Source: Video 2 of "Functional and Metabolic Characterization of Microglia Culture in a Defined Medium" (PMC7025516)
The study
The authors compare two ways of growing primary rat microglia. In one, cells shaken off mixed glial cultures from the cortex of newborn rats (P0-P2) are kept in DMEM with 10% fetal bovine serum. In the other, cells sorted magnetically with CD11b beads from P10-P12 brains are kept in a serum-free defined medium with TGF-β2, cholesterol and M-CSF. They examine shape, markers, phagocytosis, motility and metabolism.

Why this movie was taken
It is one of a pair recording live cell movement, one per culture condition. According to its caption it shows P0 microglia cultured with serum; no label in the frames confirms the condition, so a swap with the companion defined-medium movie cannot be excluded. Cells are unstained, in a glass-bottom dish, filmed in phase contrast on a Nikon Biostation IM-Q after 2 or 3 days of incubation at 37°C. Single panel, one frame per minute for 3 h, played at 7.2 frames per second. No stimulus is mentioned. No scale is given.

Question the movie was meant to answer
How do the microglia move over 3 h in this culture condition, and how far and how fast do individual cells travel?

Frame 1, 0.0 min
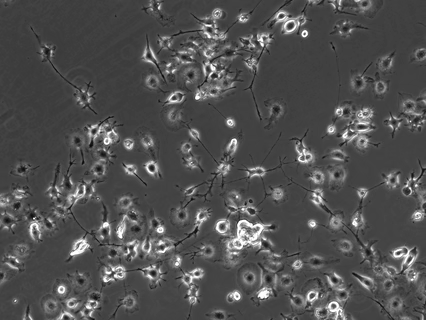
These are primary rat microglia, the brain's resident macrophages, living on glass without the neurons and astrocytes that normally surround them. In tissue, a microglial cell largely keeps its body in place while actin and microtubules extend and retract branches that sample the surroundings; in culture, the same machinery can also drive crawling, with protrusion at the front and myosin-driven retraction of the rear. Serum exposes the cells to adhesive proteins and growth factors that healthy brain mostly excludes, and in other studies it pushes microglia toward a reactive, amoeboid form. With no stimulus mentioned, the three hours should reveal baseline motility: whether cells travel or mainly remodel their processes.

At the start the population is strikingly mixed. Some cells have spread into thin, flat discs around a dark centre, some are bipolar with one long tail, and others bear spiny or branched processes, several reaching neighbouring cells. Strongly refractile round cells are probably weakly attached, dividing or dying; phase contrast alone cannot separate these. The cells gather in clumps with bare glass between them, perhaps through adhesion or local attraction. So many branched cells means shape alone does not confirm the serum condition. The elongated cells look polarised, but one frame cannot show which are migrating.

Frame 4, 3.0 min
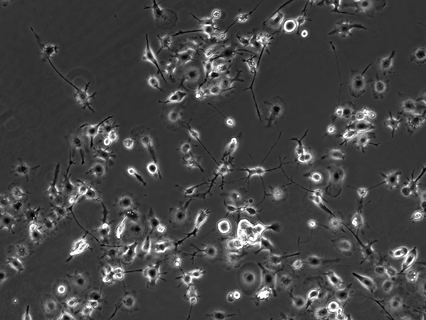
The microglia are reshaping their edges within minutes while their bodies barely travel, so baseline motility here begins as protrusion and retraction rather than crawling. Neighbouring cells do opposite things. At the top edge, one cell turns a ragged margin into a broad, thin veil, and a refractile cell nearby flattens, as expected if branched actin is pushing the membrane outward. Elsewhere, a flat cell below the upper cluster draws in much of its skirt, another near the right-hand group rounds up and becomes bright, and a short bipolar cell loses its leading process within the first minute while its tail persists and thickens. Rapid loss of spread area suggests actomyosin contraction with release of adhesions, though neither is labelled.

Because cells change in opposite directions, a focus shift cannot explain all of this. The long, thin processes hardly move, probably because they are microtubule-supported and firmly attached. Some rounding is therefore simply retraction, beyond the causes I listed earlier.

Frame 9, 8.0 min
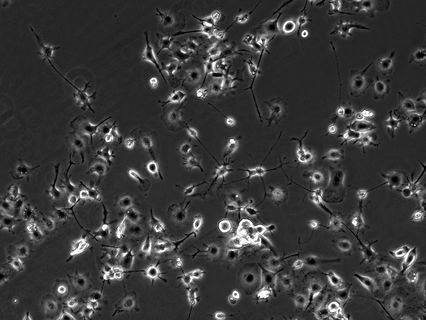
The microglia keep cycling between spreading and contraction while most bodies stay put, and some now switch which side is active. The short bipolar cell shows this best. The process I called its tail thickens at the tip, then by 7-8 min fans into a thin sheet over bare glass, while the bright body barely moves. I should correct that label: this end now behaves as a front, so the cell has probably reversed polarity, with Rac- and Arp2/3-driven actin assembly moving to the surviving process.

The flat cell below the upper cluster has regrown a broad skirt, showing that its earlier retraction was reversible, not damage. Other cells push out veils at the left-hand group and lower right. Meanwhile, a spindle-shaped cell beside the upper cluster rounds up, and an elongated cell left of the bright central clump draws in its tufted end and compacts. With no stimulus mentioned, these unsynchronised switches suggest local, cell-by-cell control. Whether new fronts will pull bodies along is still open.

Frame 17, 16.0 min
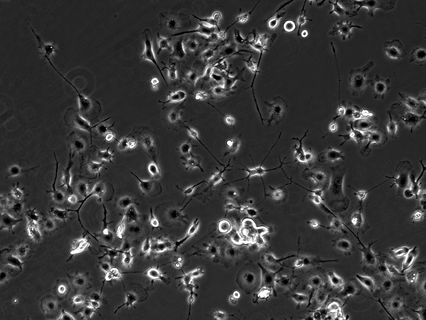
At least some microglia now turn protrusion into travel. The short bipolar cell settles the question left open: its sheet keeps advancing, then the refractile body slides into it and flattens, and by 15-16 min a thin tail marks where the body had been. It has moved about one body length, with the former tail leading. This supports polarity reversal, probably with new adhesions under the sheet gripping the glass while myosin II draws the rear forward.

A bright cell on the long curved process at left opens into a fan and shifts its body toward it. The lower of the two cells joined by the long straight process trades spines for a broad veil, probably switching from bundled filopodial actin to branched lamellipodial actin; its link to the upper cell persists. Branched cells do the same: the spiny, thick-armed cell next to the multipolar central cell loses its lower arms to a thin veil, and its body starts to shift that way, so its branches were not fixed.

The flat cell below the upper cluster shrinks its skirt again, so spreading can cycle without travel. The multipolar central cell stays anchored.

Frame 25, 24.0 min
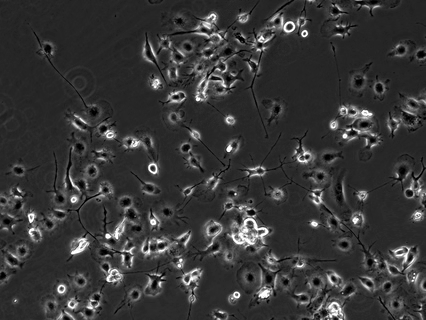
Microglia that looked round and unattached now spread, showing that some were alive and only briefly contracted, not dying. The ring-like cell beside the bright central clump opens over about 5 min into a thin skirt, while a bright cell near the lower left flattens and sends out several pointed processes. Both probably regain adhesions as actin pushes the membrane outward.

Travel remains intermittent. The reversed bipolar cell loses its sheet by about 20 min and becomes a spindle, creeping forward only slightly: its front has collapsed, probably as Rac-driven protrusion gives way to contraction. By contrast, the veiled lower cell of the linked pair at upper left keeps its broad front and advances about a body length, its link to the upper cell paying out behind it.

I earlier called the long processes nearly static, but the one descending from the upper cluster lengthens at its tip, consistent with microtubule-supported extension. The multipolar central cell still holds its place.

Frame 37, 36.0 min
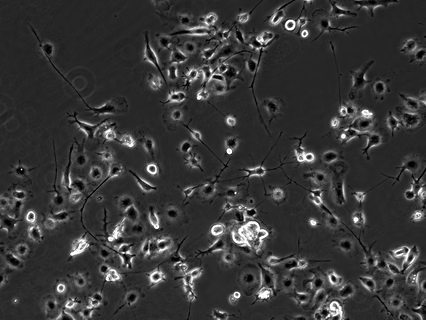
Polarised microglia are now pulling away from long, anchored processes, while others abandon their spread shape without going anywhere. The lower cell of the linked pair at upper left changes from a veiled disc into a stretched body with a fan at its far end. Its link stays attached behind it, so the front is probably gripping the glass and pulling the cytoplasm forward. The cell on the long curved process also advances behind a transient fan. Between 34 and 36 min that process loses its kinked side branch and relaxes into a smooth arc, suggesting the branch was an attachment holding it under tension.

Near the lower centre, a compact cell sends out dark arms and moves about a body length toward a granular neighbour, leaving a thin trailing process. Contact guidance or chance could explain this direction. Right of centre, a large flat cell stretches into a long, thin strip by 30 min, then withdraws that end and opens a sheet at the opposite one by 36 min, another switch of polarity.

The ring-like cell beside the bright clump loses its skirt by 26 min and stays round. Its respreading was brief; contraction or mitotic rounding is possible, but no division is visible. The multipolar central cell remains anchored.

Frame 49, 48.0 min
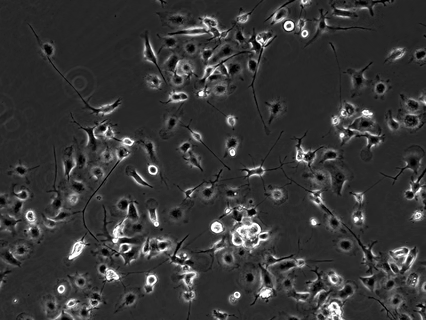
Microglia are renewing their fronts after contraction, and where the new front forms decides whether a cell travels. The cell on the long curved process keeps a small leading margin and advances roughly another body length, paying out and straightening the process behind it. By 48 min a neighbour's arm meets the arc and the arc kinks there, which supports the earlier idea that side contacts load it mechanically.

The lower cell of the linked pair instead loses its fan by about 45 min, brightens into a tufted, contracted body and stalls. Left of centre, the short bipolar cell that had reversed by 16 min reverses again: from about 42 min the end it had been trailing opens into a fan, so a tail can become a front more than once. A narrow cell below follows by 46-48 min. Each probably rebuilds an Arp2/3-driven sheet, but neither body has yet moved far. Below and left of the bright central clump, a very broad veil spreads over bare glass from about 40 min, with its dark body still behind it.

A flat, discoid cell under the upper cluster becomes lopsided and shifts behind its skirt, so radial spreading can convert to polarised movement. A round cell right of the anchored multipolar cell flattens and grows arms.

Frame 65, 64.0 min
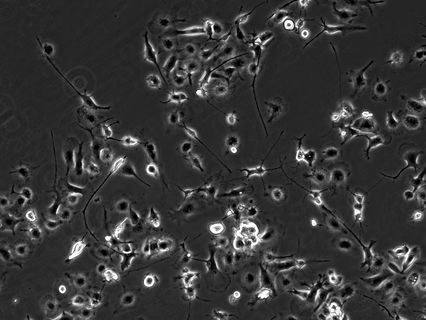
Microglia are answering the question left at 48 min: of two similar new fronts, one moves its cell and the other collapses. In the twice-reversed bipolar cell left of centre, the fan widens by 51 min, and from 53 to 56 min the body flows into it and flattens, leaving the rear as a thin tail. This brings the cell back to about where it started at 0 min, so its two bursts cancel. The front probably gained firm adhesions before contraction moved the body. The narrow cell below loses its fan over the same minutes and shrinks into a spiky body, probably because its protrusion never gripped well enough. A flat cell nearby creeps forward behind a veil, leaving spines at its rear that look like retraction fibres.

Travel can also reverse. The cell on the long curved process loses its leading margin, and its bright body slides back along the process, so this tether is also a track. The lower linked cell likewise draws back toward its link. From about 54 min the link's far tip, which extends beyond the upper cell, withdraws toward that cell. The link therefore looks like one long tail of the lower cell that merely passes the upper cell, rather than a bridge made by both. The multipolar central cell remains anchored.

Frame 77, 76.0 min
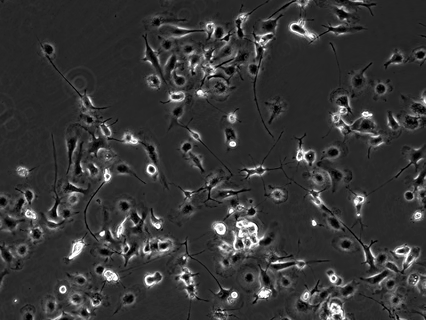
Microglia are again moving by the sheet-then-body sequence, and here its timing is clear. Below and left of the bright central clump, one cell has already spread a broad veil at 64 min. Its dark body then slides into that territory, fastest until about 70 min, while the veil shrinks and a thin, curved process lengthens behind. Probably the sheet adheres first and actomyosin pulls the body forward, with the rear still anchored. By 76 min the cell reaches a small refractile body; targeted attraction and chance are both possible.

The cell on the long curved process continues the reversal, its compact body sliding farther back along the tether. The flat cell left of centre loses its veil and spines, so that advance was brief. At the left edge, a solitary spiny cell that had been flat since the start rounds up within about 4 min, from 72 to 76 min; contraction or early death would look alike.

At the top, the larger of two round refractile cells elongates from about 68 min, touches the smaller by 70-72 min and joins it into one elongated outline by 76 min. Engulfment is the most likely reading for a phagocyte, but fusion or overlap would look similar. One at the lower left becomes peanut-shaped, from cortical contraction or incomplete division. The multipolar central cell remains anchored.

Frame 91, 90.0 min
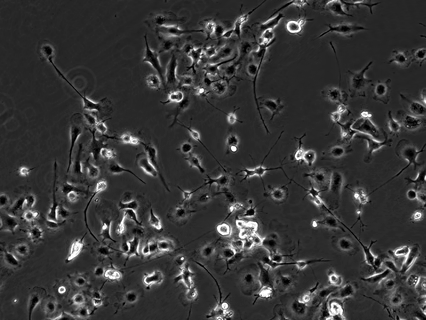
Microglia complete the migration cycle here by releasing the rear. The cell that slid toward the small refractile body had stayed tethered by its curved process. Between 78 and 81 min the forked far tip of that process lets go, and it springs back into a smooth, shorter arc while the body compacts and shifts farther on. The rear adhesions probably failed under actomyosin tension. The refractile bodies now beside this cell leave uptake possible but unproven.

At the top, the joined outline resolves into a single cell: from about 78 min the smaller round body is no longer separate, and the larger cell rounds up again alone. This strengthens the engulfment reading, although no label shows the cargo inside.

The round cell left of centre stays tight until about 83 min, then opens by 90 min into a flat, elongated cell with a thin skirt. The lower linked cell, contracted since 45 min, rebuilds a broad veil. The far end of its long tail has now withdrawn past the upper cell and stops beside it, so the rear has shortened while the front renews.

The peanut-shaped cell rounds up by 81 min and lengthens again by 88 min, which favours cortical contraction over the incomplete division I suggested. The body on the long curved process slides farther back; the multipolar central cell remains anchored.

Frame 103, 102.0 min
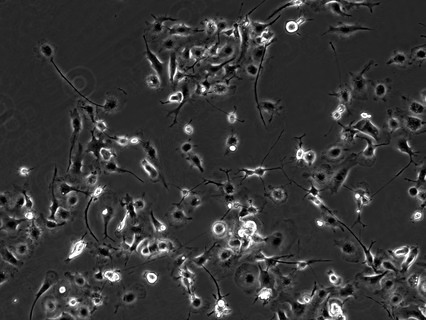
Microglia can dismantle a long process within minutes, so length alone does not make one stable, as I implied early on. The slender bipolar cell left of the multipolar central cell loses its long process from 90 to about 96 min; its tip draws in and the body recoils slightly, ending as a bright sphere. Detachment at the tip followed by actomyosin contraction is likely, perhaps with microtubule loss. The peanut-shaped cell also rounds fully by about 98 min, still without dividing.

Others travel. The lower linked cell advances about a body length behind its veil, and its long tail pays out, with the far end still beside the upper cell. A cell that has crawled in from the lower-left edge moves on behind a broad fan, leaving a long, thin tail. Inside the left-hand arc, a cell carrying a bright refractile body advances behind a very wide fan while its own tail lengthens. Near the lower centre, a neighbour polarises and meets the arc that sprang back earlier.

The multipolar central cell stays anchored, so motility remains strongly cell-specific.

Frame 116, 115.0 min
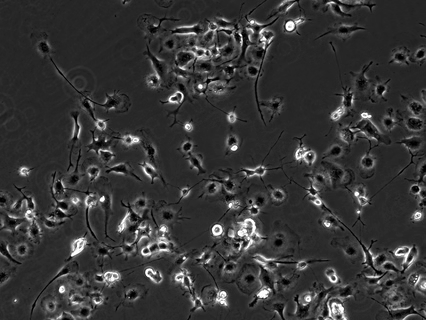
Microglia can run a whole spreading and contraction cycle within about ten minutes, without travelling. The ring-like cell beside the bright clump, round at 102 min, opens by 104-106 min into a wide, ruffled, granular disc, then is a tight bright sphere again by 111 min. Actin probably pushed out a sheet whose adhesions never matured, so cortical myosin pulled it back. This is the cell that opened briefly near 24 min, and the repeat makes the mitotic rounding I suggested less likely.

Elsewhere, sheets do pull cells along. The fan-fronted cell near the lower-left edge advances until it touches a bright neighbour, lengthening its tail. At upper left, the upper cell raises a veil facing away from the long tail beside it and shifts that way, while the lower cell keeps a veil facing the opposite way. A narrow gap appears at the tail's far end around 114 min, so the two cells are probably not pulling on each other.

Right of centre, a spindle-shaped cell shortens after 106 min and widens into a veiled disc, losing its long axis. The multipolar central cell remains anchored.

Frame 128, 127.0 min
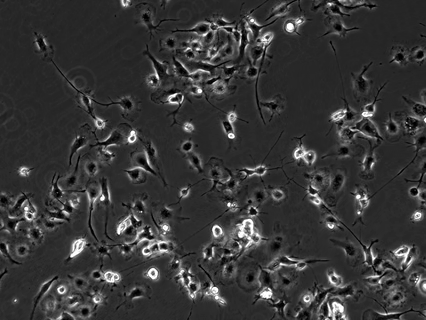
Microglia can turn back after travelling, so distance covered is not always kept. The cell near the lower-left edge that had reached a bright neighbour loses its fan, draws away from that neighbour, and slides back along its own tail as a compact spindle. Its tail adhesions probably outlasted those at the front, so actomyosin contraction pulled the body toward the remaining anchor. The contact could also have triggered retraction, but one cell cannot show that.

Left of centre, the bipolar cell reverses yet again: after shifting toward its trailing tail it opens a broad veil on that side by about 125 min, leaving a thin process at its former front. Its round neighbour, now elongated, shifts toward it behind its own fan. Beside the multipolar central cell, another microglial cell pushes a ruffled sheet over bare glass from about 121 min, and its body follows within minutes. This again fits adhesion under the sheet followed by contraction.

The veiled disc right of centre shrinks to an oval, while flat cells in the upper cluster elongate. The ring-like cell stays contracted, and the multipolar central cell stays anchored.

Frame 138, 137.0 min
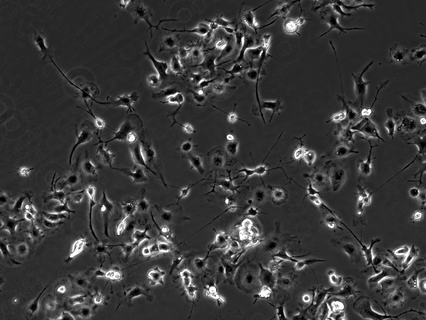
Microglia that sat contracted and refractile are re-adhering, again without travelling. The ring-like cell beside the bright clump opens at 130-132 min into a granular, ruffled disc that still persists at 137 min. A round cell below and left of it turns angular at 130 min, then flattens into a spiny rosette. Repeated opening by the ring-like cell further weakens mitotic rounding as the explanation, and probably reflects a changing balance between actin protrusion and cortical tension.

The veiled cell left of centre shows another way to reach: its veil collapses by 129 min, then a thin process lengthens toward a neighbour over bare glass while its body stays put. This is outgrowth rather than a trailing tether, probably supported by microtubules.

Others do move. A dark cell beside a small refractile body passes to its far side, and the lower-left spindle retreats about a body length. At lower right, a cell raises a large veil. The multipolar central cell stays anchored.

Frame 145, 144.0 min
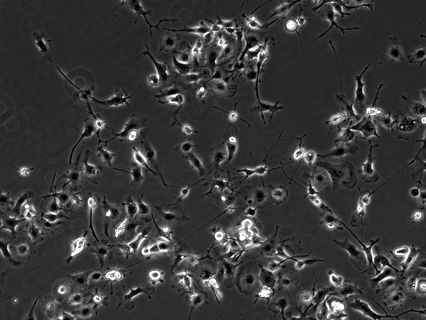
Microglia that re-adhered at 137 min contract again, so neither of those contacts held. The ring-like cell beside the bright clump closes back into a refractile ring by about 140-142 min, and the spiny rosette draws in its points and is round by 143 min. Probably the new adhesions failed to mature, letting cortical myosin win repeatedly without any visible stimulus.

Elsewhere, spreading does lead further. At lower right, the large veil has gone and a thick, elongated body lies partly where it was, the sheet-then-body sequence again. Left of the multipolar cell, the slender cell that dismantled its process by 96 min, and had been a sphere since, lengthens again from about 141 min, so rounding was reversible even after some 45 min. Nearby, a microglial cell elongates and extends a thin veil beyond the small refractile body it accompanies. Early uptake is possible, but crawling underneath would look similar.

The spindle near the lower-left edge keeps retreating along its tail and has almost left the field, undoing its whole advance. Right of centre, flat cells push a wide, ruffled sheet over bare glass.

At upper left, the lower cell's long tail fades out a short distance from the compacted upper cell, so contact there is doubtful. The multipolar central cell stays anchored.

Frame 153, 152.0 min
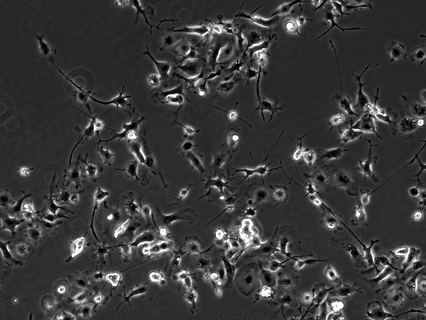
Microglia with a long tail can open a front quickly, but an early front does not guarantee travel. The cell on the long curved process, which had slid back as a bright, round head, flattens from 145 min and raises a fan by 147-149 min. It then draws the fan in, ending at 152 min as a dark, angular body only slightly farther out along its still-attached tail. Actin protrusion probably outran adhesion, letting contraction reclaim most of the sheet. A neighbour to its right instead keeps its fan from 147 min and stretches toward it. Above them, the bipolar cell loses its thin process while a veil grows on the opposite side, probably a redirection of polarity.

Right of centre, the wide ruffled sheet shrinks by 147 min without carrying its cell far. Several upper-cluster cells flatten into discs.

The lower cell's long tail at upper left relaxes from a kink into a smooth arc, suggesting less sideways pull. Its far end still fades out just short of the upper cell, so the tail holds its line without a clear hold on that cell, probably by its own adhesions to the glass. The multipolar central cell remains anchored.

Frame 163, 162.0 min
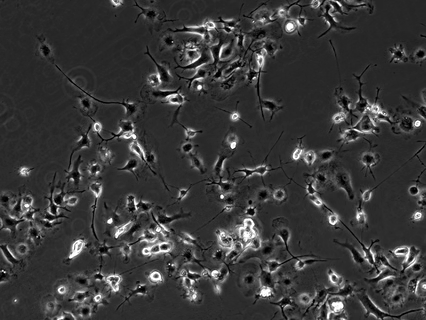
Microglia again separate fronts that pull a body along from fronts that collapse. Near the lower centre, a spiny, branched cell rebuilds itself as a polarised one: by 157 min a rounded fan forms at one end, and the body then moves up behind it, drawing out a thin tail still joined to the branched neighbours. Adhesion under the fan, followed by contraction, probably drives this. At the lower right, the cell that raised a veil earlier does so again and then stretches about a body length, replacing the veil with a thick spindle.

The fan left of centre fails. It tapers by 155 min and becomes a narrow arm with spines at its tip, probably because Arp2/3-driven sheet growth stops, leaving filopodia or retraction fibres. Right of centre, a flat cell spreads a wide ruffled sheet until about 160 min, then narrows with its dark body elongated.

The ring-like cell beside the bright clump reopens by 154-155 min, still without dividing. The lower linked cell swaps spines for a small veil. Its long tail reaches the upper cell only as a faint line near 156-160 min, so any contact there comes and goes. The multipolar central cell stays anchored.

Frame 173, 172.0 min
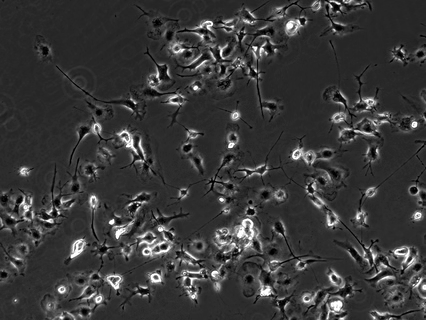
Microglia can pinch in two and then undo it, so a double outline here does not prove division. A round cell near the lower centre, the one that was peanut-shaped earlier, stretches at 164 min and looks like two unequal, touching bodies at 165-167 min. The smaller part then shrinks, and by 172 min a single bright ring remains. A cortical bleb that myosin pulled back is likely; a second cell briefly separating from it is less so.

Left of centre, the bipolar cell raises a wide veil by 164-165 min, shifts against its elongated neighbour, then loses most of that sheet by 172 min. On the right-hand group's outer edge, a spiny cell repolarises, with a fan facing bare glass and its body drawn out behind. The lower linked cell advances modestly with its tail still trailing, though the tail's far end no longer reaches the upper cell.

By contrast, the fan-led cell near the lower centre narrows and stalls, and the lower-right spindle withdraws one end, probably as contraction overtakes protrusion. The multipolar central cell remains anchored.

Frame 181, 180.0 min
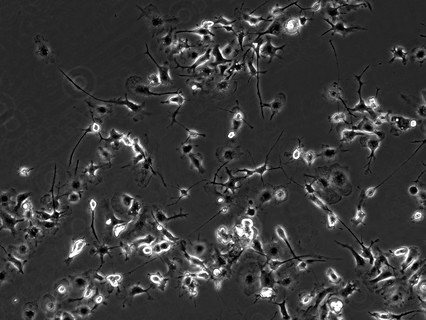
Microglia finish the movie still cycling, with no shift toward one shape or shared direction. Left of centre, an elongated cell beside a granular neighbour raises a veil at one end by 176 min, and its dark body moves into it by 179-180 min, another short sheet-then-body sequence. The bipolar cell also raises a fresh veil over bare glass from 176 min, and a cell below the upper cluster raises a fan.

Others contract. The fan-led cell near the lower centre, which had stalled, does not recover: it closes its front and becomes a refractile spindle by 177-180 min, on a tail still joined to the branched neighbours. The fan on the right-hand group's outer edge collapses too. Right of centre, a flat cell widens into a lobed disc without clear travel.

At upper left, the lower cell's long tail ends clearly short of the upper cell, so its rear has let go there while staying attached to the glass. The multipolar central cell stayed anchored throughout.

Over three hours, then, travel came in bursts, often of about a body length and often reversed, probably limited by whether adhesions under new fronts held. Without a scale, absolute speed cannot be given.

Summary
Microglia moved here by a loop of protrusion, adhesion and contraction. Actin probably pushed out a thin sheet; if its adhesions held, contraction drew the body in, and if not, the sheet collapsed. Neighbouring cells ran this loop out of step, with no stimulus mentioned.

The early minutes were mostly edge remodelling. By 16 min a bipolar cell had reversed polarity and moved about a body length; it reversed again from 42 min and was back at its starting place by 56 min. Similar steps followed at 64-70 and 176-180 min. Other fronts failed, as at 48-64, 152 and 170-180 min. Rears trailed thin tethers that could lengthen (36 min), serve as tracks for retreat (48-144 min) or snap free (78-81 min). The long "link" at upper left was probably one cell's tail: from 54 min its tip withdrew past the upper cell and later ended short of it. At the top, a smaller round body stopped being separate as a larger cell joined it at 68-78 min, probably engulfment. Some rounded cells opened and closed repeatedly; one that rounded at 72-76 min never reopened. The multipolar central cell stayed anchored for all three hours, and no common direction or completed division was seen. Sheets, contraction and position changes are visible; the molecules driving them are inferred.

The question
The movie answers this partly. Cells move in intermittent bursts, often 5-10 min long, separated by pauses and reversals. Taking a body length as an elongated cell without its tail, the cell on the curved process goes about two body lengths between 16 and 48 min and loses most of that by 144 min. The lower linked cell ends about two from its start. The longest runs are about three: one cell from the lower-left edge between 76 and 115 min, undone by about 145 min, and the sheet-led cell below the bright clump between 54 and 82 min. That is roughly one body length per 10-15 min. The multipolar cell's body shows no net travel. These are estimates from a few cells that could be followed; absolute speed needs a scale and full tracking.

The serum condition is unlabelled, but the companion defined-medium movie changes faster: pixel patterns 30 min apart correlate at about 0.31 there and 0.58 here. Other work reports faster movement and longer travel in defined medium than in DMEM with 10% serum (PMC7982483), so this supports the caption. Cell density or contrast could also contribute.

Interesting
1. Tethers may act as tracks and springs. One body slid back along its process, and another process recoiled when its tip released at 78-81 min. The bipolar cell used its tail as its next front. Stored tension could limit net travel. The behaviour is clear; its mechanism is moderately likely. Laser cutting, with and without blebbistatin, would test it.

2. Repeated rounding may be a contractile cycle. The ring-like cell opened near 24, 105, 131 and 155 min, and a nearby round cell changed between peanut, ring, rosette and double outline without dividing. Adhesions may fail to mature. Moderate confidence; LifeAct and paxillin imaging, plus a Rho-kinase inhibitor, would show whether contraction precedes adhesion loss. A DNA dye would exclude mitosis.

3. Stationary and roaming cells share the same medium. The multipolar cell's persistence could reflect stronger adhesion, a different microglial state, or another glial type. The contrast is certain, its cause unknown; a branched neighbour gave up its arms and moved by 16-28 min, so shape alone does not predict it. Staining for Iba1, GFAP, an oligodendrocyte-lineage marker and adhesion proteins after filming, matched to tracks, would separate these.

